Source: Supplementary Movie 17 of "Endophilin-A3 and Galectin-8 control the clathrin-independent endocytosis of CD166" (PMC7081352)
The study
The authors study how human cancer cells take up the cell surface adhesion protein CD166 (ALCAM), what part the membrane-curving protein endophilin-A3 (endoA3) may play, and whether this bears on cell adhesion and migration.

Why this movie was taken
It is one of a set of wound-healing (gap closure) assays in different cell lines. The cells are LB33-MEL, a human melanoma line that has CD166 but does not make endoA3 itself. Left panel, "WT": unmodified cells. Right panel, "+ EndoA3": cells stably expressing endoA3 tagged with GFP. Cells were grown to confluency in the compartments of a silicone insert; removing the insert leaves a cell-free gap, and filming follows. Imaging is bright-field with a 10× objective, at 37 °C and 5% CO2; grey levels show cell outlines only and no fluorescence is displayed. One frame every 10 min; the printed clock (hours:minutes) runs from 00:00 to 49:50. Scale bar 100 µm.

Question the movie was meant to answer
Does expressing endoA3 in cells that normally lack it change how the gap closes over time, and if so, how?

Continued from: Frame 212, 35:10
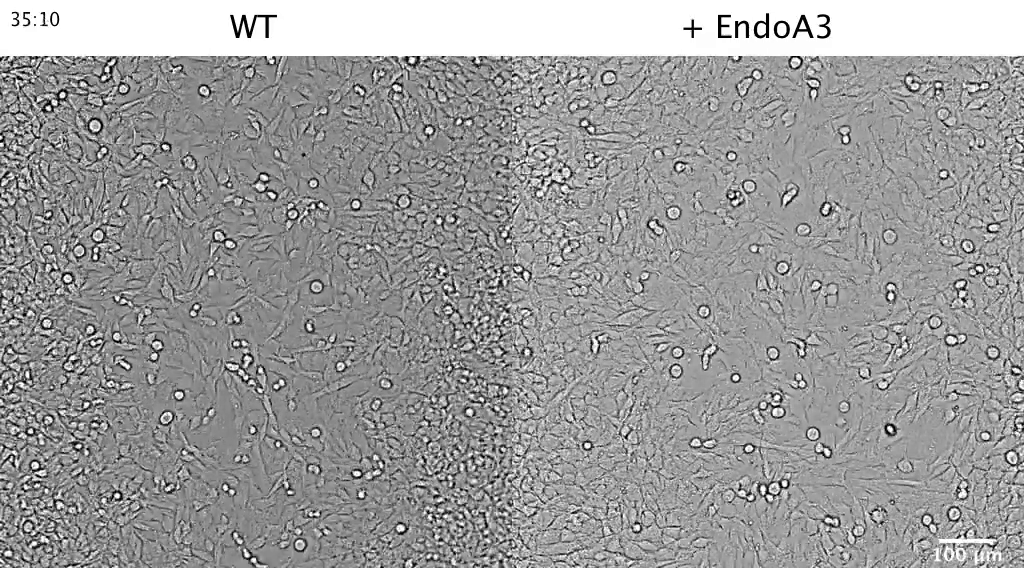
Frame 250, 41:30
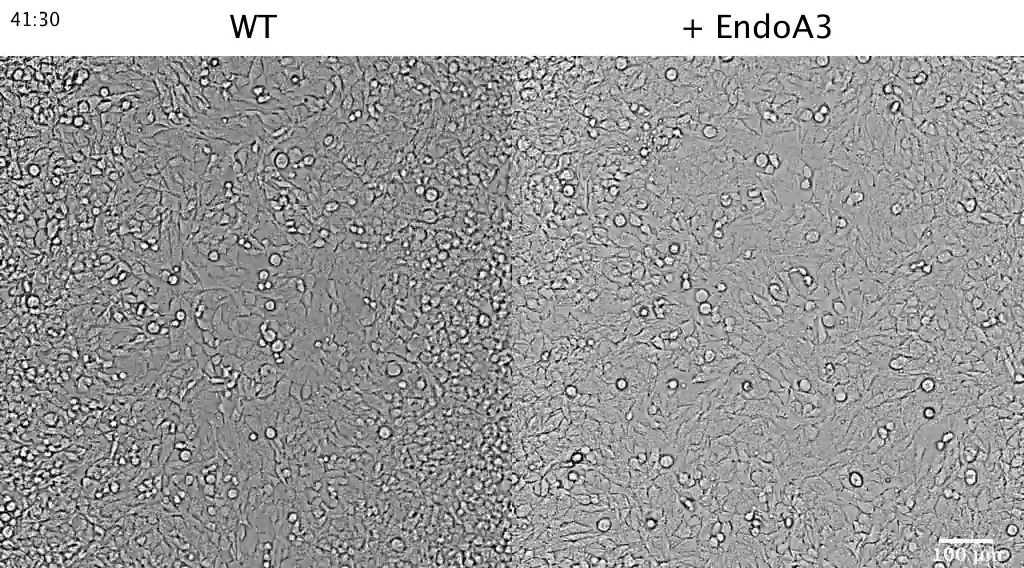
Both melanoma sheets are now past closure and are thickening their new layer. The endoA3 cells encroach on the sparse area left behind a former margin but do not fully close it: it is still thinly occupied at about 38:20, shrinks as flat and spindle-shaped cells extend along its rim, and remains as a small smooth patch at 41:30. A patch that motile cells rim but do not enter is probably held by a very flat cell or is a poorly adhesive spot. WT cells also pack more closely over the former gap, yet the flanks stay more crowded, with many compact cells. Migration and local division probably both contribute to this filling. With so little free space left, the period says little more about closure speed, and CD166 uptake remains unseen.

Cells continue to round up and pair in both lines. The small, dense endoA3 cell I suspected of dying is still round at 36:20, when a large round neighbour divides against it. Beside the sparse area, an endoA3 doublet stays compact until about 36:50 and has flattened by 38:00, so daughters can be slow to respread. Another endoA3 cell is compact and teardrop-shaped at 37:20, becomes oval, and stays in place undivided through 41:30. That is long for ordinary mitotic rounding, so it probably failed to respread or is unhealthy.

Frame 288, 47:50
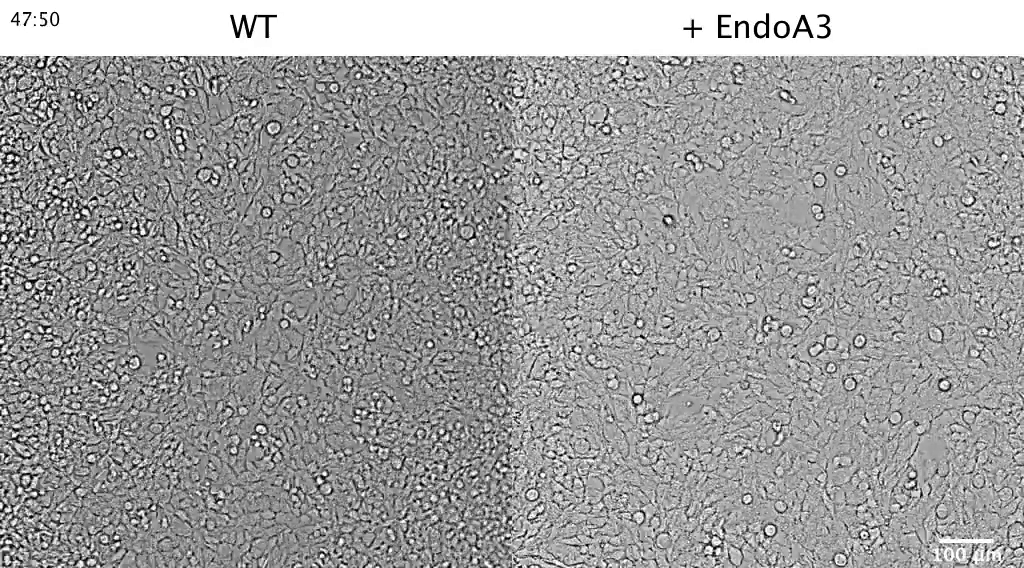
Both melanoma sheets remain closed and keep becoming denser, with the change most obvious in WT. Compact, closely packed WT cells extend further from one crowded flank into the former gap, blurring the boundary that was still clear at 41:30, while many central cells remain flat or spindle-shaped. Continued division together with cell movement down the density gradient probably drives this evening out, although their shares cannot be separated here. EndoA3 cells form a more uniform, flatter layer, but their different starting density prevents attributing that to endoA3.

Closure is not perfectly sealed or static. Small smooth patches lie among both lines, either residual openings or extremely thin cells, and cells still shift and change orientation around them. One in the endoA3 layer is the same sparse spot behind the former margin, and a WT patch near a former margin is equally fixed in place, so these are stable features rather than gaps in passing. Rounded and paired cells persist, so confluence has not visibly ended division. The oval endoA3 cell becomes fully round, stays undivided until about 44:50 and is gone by 45:10 without a doublet in its place; it probably detached or respread. This interval adds nothing to the earlier endoA3 lead, and CD166 remains unseen.

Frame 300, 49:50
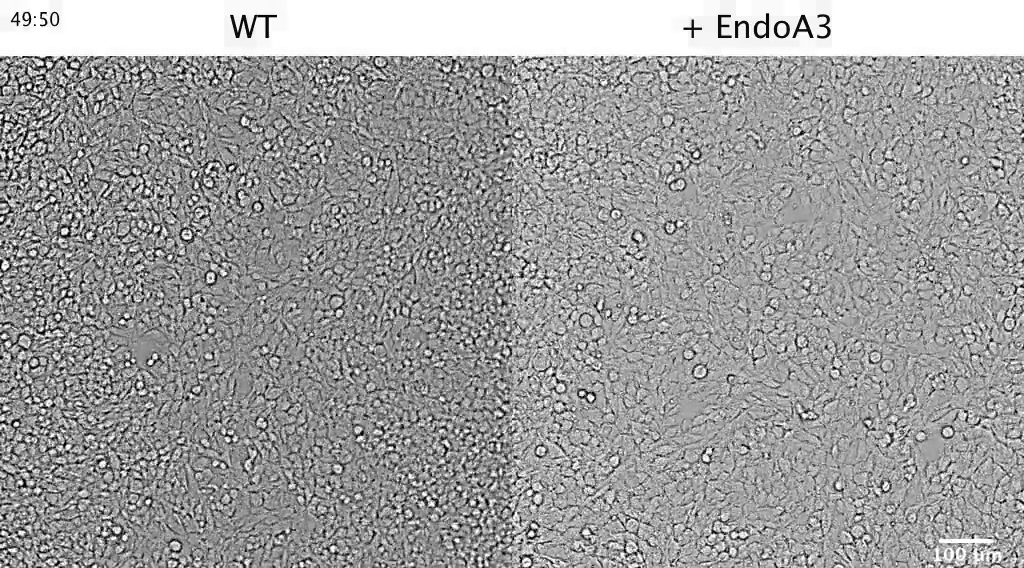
Both melanoma sheets end the movie closed, and division is now the clearest activity. In the endoA3 sheet, one cell stays round from 49:10 to 49:30 and looks two-lobed by 49:50, while another, round at about 49:20, is a clear doublet by 49:40. Both fit cytokinesis, so crowding has not stopped proliferation. WT cells remain more crowded on their flanks than endoA3 cells, with little change in overall density over these two hours.

Smooth patches persist in both layers, at the same places as before, even though motile cells surround them. They may be very thin cells or small openings that neighbours have not filled.

Overall, endoA3 cells first touched across their gap about seven hours before WT cells did (about 22:00-22:30 against 29:20-29:40), but WT caught up while both filled their last pockets. This supports faster crossing with endoA3, although a single field, a narrower starting gap, different initial density and an advance carried mainly by one endoA3 margin limit the claim. Because CD166 is never seen, its altered uptake remains a plausible explanation that this movie cannot test.

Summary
Both melanoma sheets close a gap of about 500 µm by combining migration with division. Edge cells, freed from the insert walls, probably use actin-driven lamellipodia and integrin adhesions to pull forward. They spend the first 3-4 h respreading, with little net advance, and both fronts are clearly advancing by 7:30-10:10. WT cells advance in lobes, and by 20:20 many migrate alone. EndoA3 cells mostly advance as flat, loosely connected cells, mainly from one margin, also with some stray cells. They first touch across the gap at about 22:00-22:30, while several leaders are rounded for division, and broaden that bridge by 25:30. WT cells first connect at about 29:20-29:40, with scattered cells serving as stepping stones, and largely cover their gap by 34:20-35:10. By then WT has caught up, because small endoA3 pockets fill slowly. Both lines then thicken to 49:50. Cells keep rounding and pairing throughout, so division continues after closure, while small smooth patches persist in both layers.

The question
The movie answers it partly. EndoA3 cells cross the gap faster: from 3:30 to 14:00 their gap narrows by about 17 µm per hour, against 13 in WT. At 21:00 roughly 110-150 µm remains bare, averaged along the gap, against about 245 µm in WT, and they bridge about seven hours earlier. Their gap started only about 45 µm narrower, which does not explain that difference. The lead shrinks to little by 30:30 and is gone by 35:10, so endoA3 changes the pace of crossing rather than the ability or time to seal. One endoA3 margin advances about twice as far as the other, which is no faster than WT. One field per line, unequal starting density and a stable line compared with unmodified cells limit the claim. CD166 is not visible, so its uptake is untested as the cause.

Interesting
1. EndoA3 cells cross faster without scattering more: at 17:00-20:20 about six lie apart from the sheets, against six to eleven in WT. In other work on this line, endoA3 raised CD166 uptake about threefold, yet depleting it changed surface CD166 only slightly, and internalised CD166 travelled back to the Golgi (PMC13102394). Faster turnover and re-delivery of adhesion molecules, rather than simple loss of cohesion, may therefore matter. Elsewhere the sign varies: endoA3-driven uptake is reported to reduce adhesion and promote migration of osteosarcoma cells (PMC12457278), whereas silencing CD166 slowed gap closure in a uveal melanoma line (PMC3383762). Confidence is moderate for the pattern, low for the cause. Test by tracking single cells, measuring surface CD166, and depleting CD166 in both lines.

2. EndoA3 leaders round up to divide at the near-bridge (20:30-22:30), yet the gap there keeps narrowing and flat neighbours make the first contact. Mitosis probably costs a cell its traction without stopping the front. Confidence is high that edge cells divide, low that this slows closure. Test by comparing local front speed around divisions and by blocking proliferation.

3. WT closure doubles its pace, to about 25 µm per hour, once the sheets reach their scattered cells (25:30-30:30), while endoA3 bridges early but leaves pockets. Dispersal and spreading may thus favour different stages of closure, but the crowded WT flanks and unequal seeding could also explain it. Confidence is moderate for the pace, low for the cause. Test with matched densities, nuclear counts and cell-area measurements, including a GFP-only control.

